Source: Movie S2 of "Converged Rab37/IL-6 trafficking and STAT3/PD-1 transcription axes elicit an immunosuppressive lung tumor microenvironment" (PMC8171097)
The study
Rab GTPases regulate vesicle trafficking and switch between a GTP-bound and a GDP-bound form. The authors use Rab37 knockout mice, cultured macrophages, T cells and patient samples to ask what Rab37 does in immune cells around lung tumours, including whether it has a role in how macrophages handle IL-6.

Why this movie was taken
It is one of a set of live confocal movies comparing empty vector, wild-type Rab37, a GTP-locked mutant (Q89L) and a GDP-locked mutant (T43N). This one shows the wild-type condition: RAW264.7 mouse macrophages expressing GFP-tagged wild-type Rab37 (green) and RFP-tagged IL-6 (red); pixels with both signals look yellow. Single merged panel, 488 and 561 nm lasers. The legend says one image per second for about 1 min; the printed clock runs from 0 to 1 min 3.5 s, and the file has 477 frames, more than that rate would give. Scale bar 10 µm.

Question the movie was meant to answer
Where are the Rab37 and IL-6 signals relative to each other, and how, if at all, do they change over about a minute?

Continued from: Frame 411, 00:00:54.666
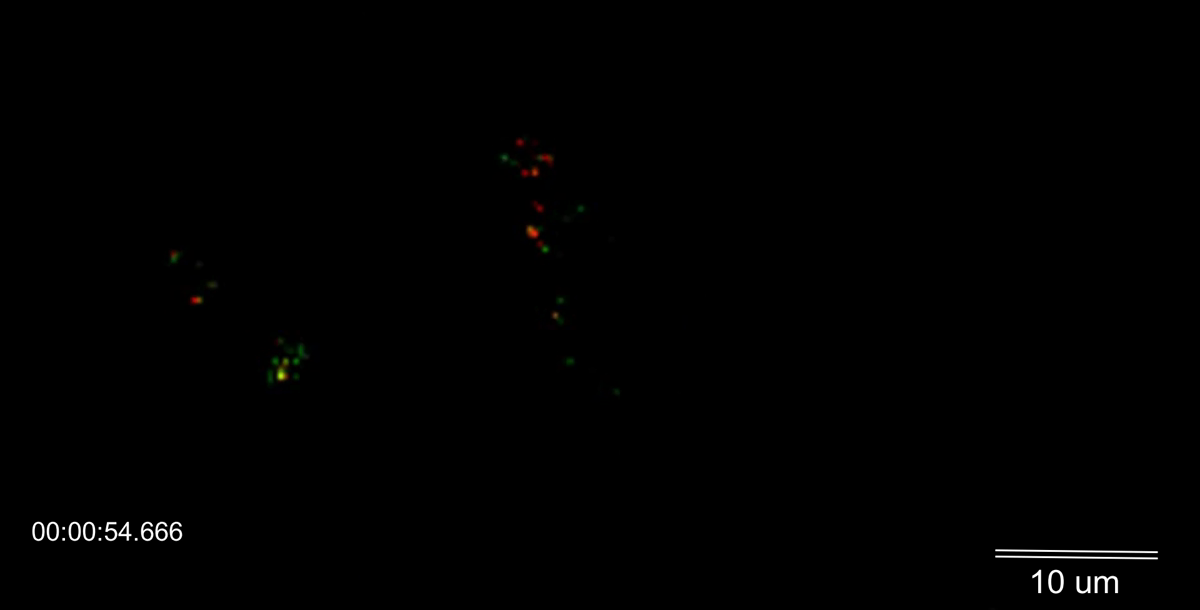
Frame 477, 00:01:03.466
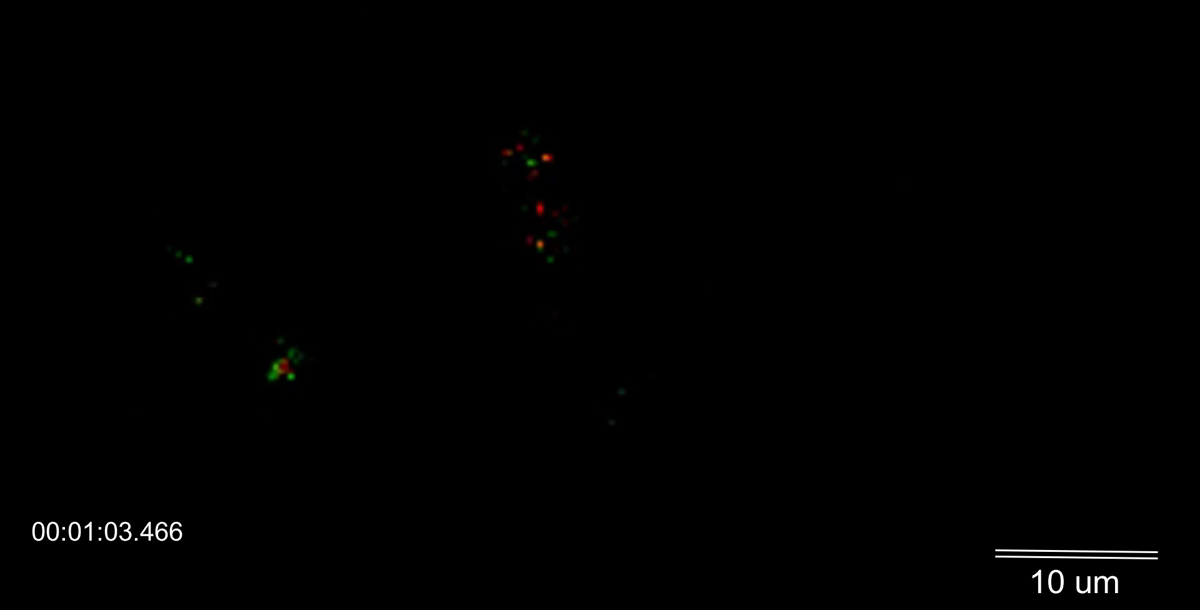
The macrophages rearrange even some of their longest-lived Rab37/IL-6 compartments over these 8.8 s. The arc's main site is evenly double-positive again at 56.4 s, then loses its IL-6 by 58.8 s, when only Rab37 lingers nearby. IL-6 reappears in the last image on a mixed spot about 0.9 µm away, where Rab37 had already been visible since 60 s. The site may have shifted, or another vesicle may have taken up the view. The tip's neighbour fades to dim IL-6, while a site about 1 µm away becomes compactly double-positive.

In the brighter cluster, the isolated spot briefly regains IL-6 and some Rab37 at 55-56 s before fading again to faint signal, which fits movement in depth or partial refilling better than a single final fusion. The patch turns from two double-positive spots to an IL-6 core flanked by Rab37, as early in the movie. The far-arm site is strongly double-positive at 57.6-58.8 s, then fades in both proteins.

IL-6 in the arc falls by more than half by 60 s and rebounds in the last image, which bleaching cannot do. Over the minute, Rab37 and IL-6 associate partially and reversibly, mostly at slow-moving sites. No traceable transport or secretion is visible, and only the mutants can test nucleotide dependence.

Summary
Macrophages release IL-6 from small carriers after it leaves the Golgi, and Rabs recruit machinery that moves, tethers and fuses such carriers. Here, wild-type Rab37 and IL-6 are in puncta from 0 s. IL-6 is concentrated in two compact clusters and at one end of a curved population, where it overlaps or abuts Rab37. Many other Rab37 puncta lack detectable IL-6.

The isolated spot in the brighter cluster stays within about 0.15 µm for over 50 s, while the arc's main site creeps about 1.2 µm between 11 and 56 s (roughly 25 nm/s) as its neighbour stays put. The Rab37/IL-6 balance changes in opposite directions at neighbouring sites, with gains at 15.1, 30.7 and 43-46 s that partly reverse. The isolated spot turns IL-6-rich around 40-43 s mainly because Rab37 falls, recovers, drops nearly all its signal at 52.8 s and briefly regains IL-6 at 55-56 s. The main site loses its IL-6 by 58.8 s.

Total Rab37 falls to about 20-25% and IL-6 to about 30-45% of the first image, much of it within 2.4 s; similar early losses in the empty-vector and GTP-locked movies make this no sign of release. Local Rab37 exchange, vesicle trading and focal change could each contribute to the rest. I saw no traceable transport or secretion.

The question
The movie answers partly. Rab37 covers about 57% of the IL-6 area; displacing one channel by 0.6 µm leaves about 20%, so the overlap is not just crowding. It peaks near 66% between 15 and 30 s and is about half in the last quarter. Scored the same way, the single companion movies give about 19% for empty vector, 51% for GTP-locked and 24% for GDP-locked Rab37. That order fits nucleotide-dependent association, but one field each, with differing brightness, cannot establish it.

The association is partial and reversible, and the kymograph's site staying put for about 53 s does not prove a shared membrane. New images come every 1.2 s and seem to blend two scans, and detail stops near 0.3 µm. Weak puncta and focal drift leave co-transport and release unresolved; a large common channel offset was not found.

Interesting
1. The isolated spot loses both proteins almost in one step at 52.8 s, while its neighbouring patch persists, and IL-6 flickers back at the same place at 55-56 s. Movement in depth fits that return better than a single fusion. Confidence is high for the loss and return, low for the cause. Fast z-stacks or TIRF with a pH-sensitive IL-6 tag would separate these.

2. In the patch, Rab37 repeatedly flanks an IL-6 core (8.3 and 63.5 s). This could be one endosome with separate domains, or docked vesicles. Confidence is moderate for the arrangement, low for its identity. Simultaneous two-channel super-resolution or correlative electron microscopy with recycling-endosome markers could tell.

3. One site in the arc's trailing part stays within about 0.3 µm from 24 to 60 s, apart from a faint spell at 42-47 s, and alternates between Rab37-rich and IL-6-rich. Around 25-30 s its Rab37 falls by over 90% and partly returns while IL-6 remains, as Rab37 cycling on a standing IL-6 compartment would do; two touching vesicles could mimic it. Most other far-arm Rab37 puncta lack IL-6 and may carry other cargo; in lung cancer cells Rab37 promotes TIMP1 secretion (PMC9717497). Confidence is high for the alternation, low for its cause. Photobleaching recovery of Rab37 on single IL-6 sites, with other tagged cargoes, would test it.

